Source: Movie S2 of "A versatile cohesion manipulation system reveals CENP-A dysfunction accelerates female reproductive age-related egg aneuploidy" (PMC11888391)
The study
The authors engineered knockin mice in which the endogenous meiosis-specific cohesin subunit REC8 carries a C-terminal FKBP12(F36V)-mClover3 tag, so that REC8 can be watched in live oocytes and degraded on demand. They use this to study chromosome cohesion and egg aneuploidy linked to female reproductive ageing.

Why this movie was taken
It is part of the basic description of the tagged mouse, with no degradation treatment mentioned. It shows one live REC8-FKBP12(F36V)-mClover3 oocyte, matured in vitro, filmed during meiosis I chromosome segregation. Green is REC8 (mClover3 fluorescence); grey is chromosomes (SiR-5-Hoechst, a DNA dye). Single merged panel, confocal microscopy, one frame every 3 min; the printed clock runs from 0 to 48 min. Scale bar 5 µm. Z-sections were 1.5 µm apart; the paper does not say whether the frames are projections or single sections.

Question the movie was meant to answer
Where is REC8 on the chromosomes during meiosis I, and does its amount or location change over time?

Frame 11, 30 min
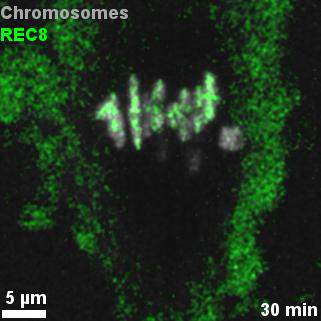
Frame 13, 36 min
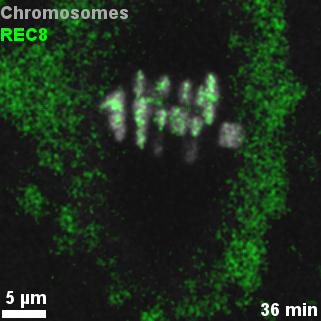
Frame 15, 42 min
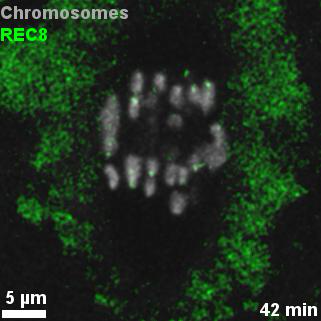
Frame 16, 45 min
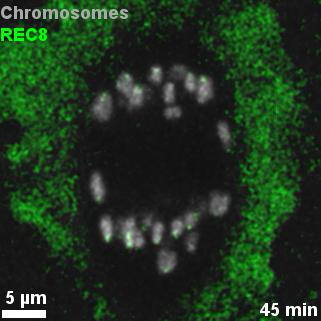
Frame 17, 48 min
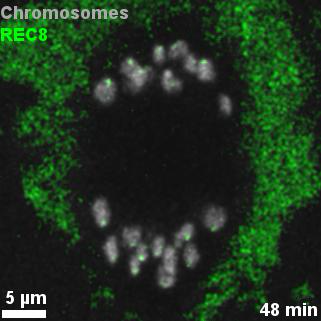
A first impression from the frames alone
REC8 falls by more than half before homologs visibly part, suggesting a threshold for release. Seen: after half an hour of roughly steady signal, REC8 drops by about 30% at 36 min and nearly 60% at 39 min. DNA signal is steady and the row is still joined. About a tenth remains at 42 min, when most homologs have parted. Known: separase cleaves arm REC8 at anaphase I. Inference: bivalents may tolerate large cohesin loss and then release abruptly. That margin could shrink in aged oocytes that begin with less REC8. The 3 min interval and displayed single-panel intensities limit the precision, and cohesin release without cleavage is not excluded.

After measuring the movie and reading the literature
Most chromosome glue goes before chromosome pairs separate
In one live mouse egg cell, the glue protein REC8 falls to a bit under half of its earlier brightness on the chromosomes one frame (3 minutes) before the row of chromosome pairs pulls apart, which fits ordinary enzyme cutting that continues until few links remain.

REC8 cohesin along the arms holds homologous chromosomes together until separase cuts it at anaphase I. The first reader saw REC8 fall before homologs part and proposed a release threshold.

What this movie cannot test comes first: separase activity, REC8 dose, age and whole-volume signal. The threshold is therefore inference, and everything rests on one oocyte.

The fall is real. Green signal inside a DNA mask is about 0.77 of plateau at 36 min (95% 0.57-0.96), 0.44 at 39 min (0.33-0.56) and 0.10 from 42 min. At 39 min, 4 of 5 boxed bivalents and 10 of 13 column blocks are below half; the leftmost bivalent still has 0.66. DNA and cytoplasmic green hold at 39 min, when REC8 is 9.5 SD below plateau, so bleaching or lost focus do not explain it. 'More than half' is the central value, not a firm bound.

The row has not moved apart by 39 min: its halves are 3.26 um apart, within the earlier range, and 7.98 um at 42 min. Single bivalents are less clear. Two show DNA mid-gaps at 36 min, but similar gaps come and go earlier. At 42 min one bivalent-length bar with about 15% REC8 has not visibly split, which could be a late pair or an overlap.

The best explanation is ordinary: separase cuts arm REC8 over several minutes and homologs part when few links remain. A separase sensor in mouse oocytes is cut only in the last 30 min before polar body extrusion. Gradual cutting gives a lag with or without a sharp threshold. The data only bracket total REC8, including protected centromeric REC8, between about 44% and 10% at parting.

The source paper pictures the sequence in Fig. 1B, with dimming frames labelled metaphase, but I found no plot or mention of the lag. Fig. 2 shows aligned metaphase I plates at about 20% REC8. Figs S1 and S2 add no live REC8. The published version tests a threshold directly: separated sister chromatids rise sharply below about 50% REC8, but in eggs, not for homologs. Fly mitosis tolerates about 80% loss; worm oocytes keep cohesin until seconds before segregation.

No other movie opened shows live REC8, so there is no repeat. What is left as new is a modest time course in one cell. Fast full-volume imaging of several oocytes, scoring REC8 and homolog distance per bivalent with and without partial degradation, would test the rest.

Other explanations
1. Plane shift or bleaching makes the drop. For: the plane does shift over the movie, early frames are brighter, one cytoplasm measure dips at 36 min. Against: at 39 min DNA and cytoplasm hold while REC8 is 9.5 SD down. About 5%.
2. Some homologs already part at 36-39 min, so no lag for them. For: mid-gaps in 2 of 5 boxed bivalents at 36 min. Against: similar earlier gaps, shallower at 39 min, row half-distance unchanged. About 15-20% for some bivalents; can coexist with the main explanation.
3. Release without cleavage. For: not tested; a Wapl-dependent Rec8 release is described in late prophase I of budding yeast (PMC6317811, abstract only). Against: in mouse oocytes Wapl mainly releases Scc1-cohesin (PMC7147110, abstract only). About 5%.
4. A specific mechanical threshold with abrupt release. For: metaphase I plates remain aligned at about 20% REC8 after dTAG-13 (Fig. 2A,B); a cohesin margin exists elsewhere. Against: no dose variation; bivalents differ at 39 min (0.28-0.66). About 25%, within the main explanation.

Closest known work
Nearest: PMC12618256 (opened, parts; published version of the source). REC8 titration by degrader: little effect down to 60-70%, sharp rise of separated sister chromatids below about 50%. Same mouse, same threshold idea; differs in being sisters in metaphase II eggs and fixed intensities. Left as new: only a live time course of endogenous REC8 against homolog parting in one oocyte, already pictured but not plotted.
PMC12017502 (opened, parts): separase sensor in mouse meiosis I, last 30 min before polar body; reporter, 10 min frames.
PMC10760073 (opened, parts): worm meiosis I, live GFP::COH-3 stays until seconds before segregation; same kind of measurement, shorter lag.
PMC6168270 (opened, parts): fly mitosis, cohesion lost only after more than 80% cohesin removal.
PMC4791431 (opened, parts): mouse bivalents survive with half of Rec8 uncleavable; cites 13% sufficing in yeast.
PMC13175033 (opened, parts): fission yeast; cites sharp cohesin cleavage just before separation, models a low residual number.
PMC12436617, PMC9656630, PMC8629431 (opened, parts): no endogenous REC8 timing curve in the passages read.

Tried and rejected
Bleaching or display rescaling. Mask-threshold dependence (five thresholds agree). Saturation as the cause (it would hide the fall). DNA mid-gaps as proof of early parting (they fluctuate earlier). Order of loss versus parting on each bivalent: not resolvable, boxes are noisy and registration correlation for frames 8-14 is only 0.58-0.87. Long bar at 42 min as proof of a bivalent joined at 15% REC8: overlap cannot be excluded. Replicates: neither opened movie shows live REC8.

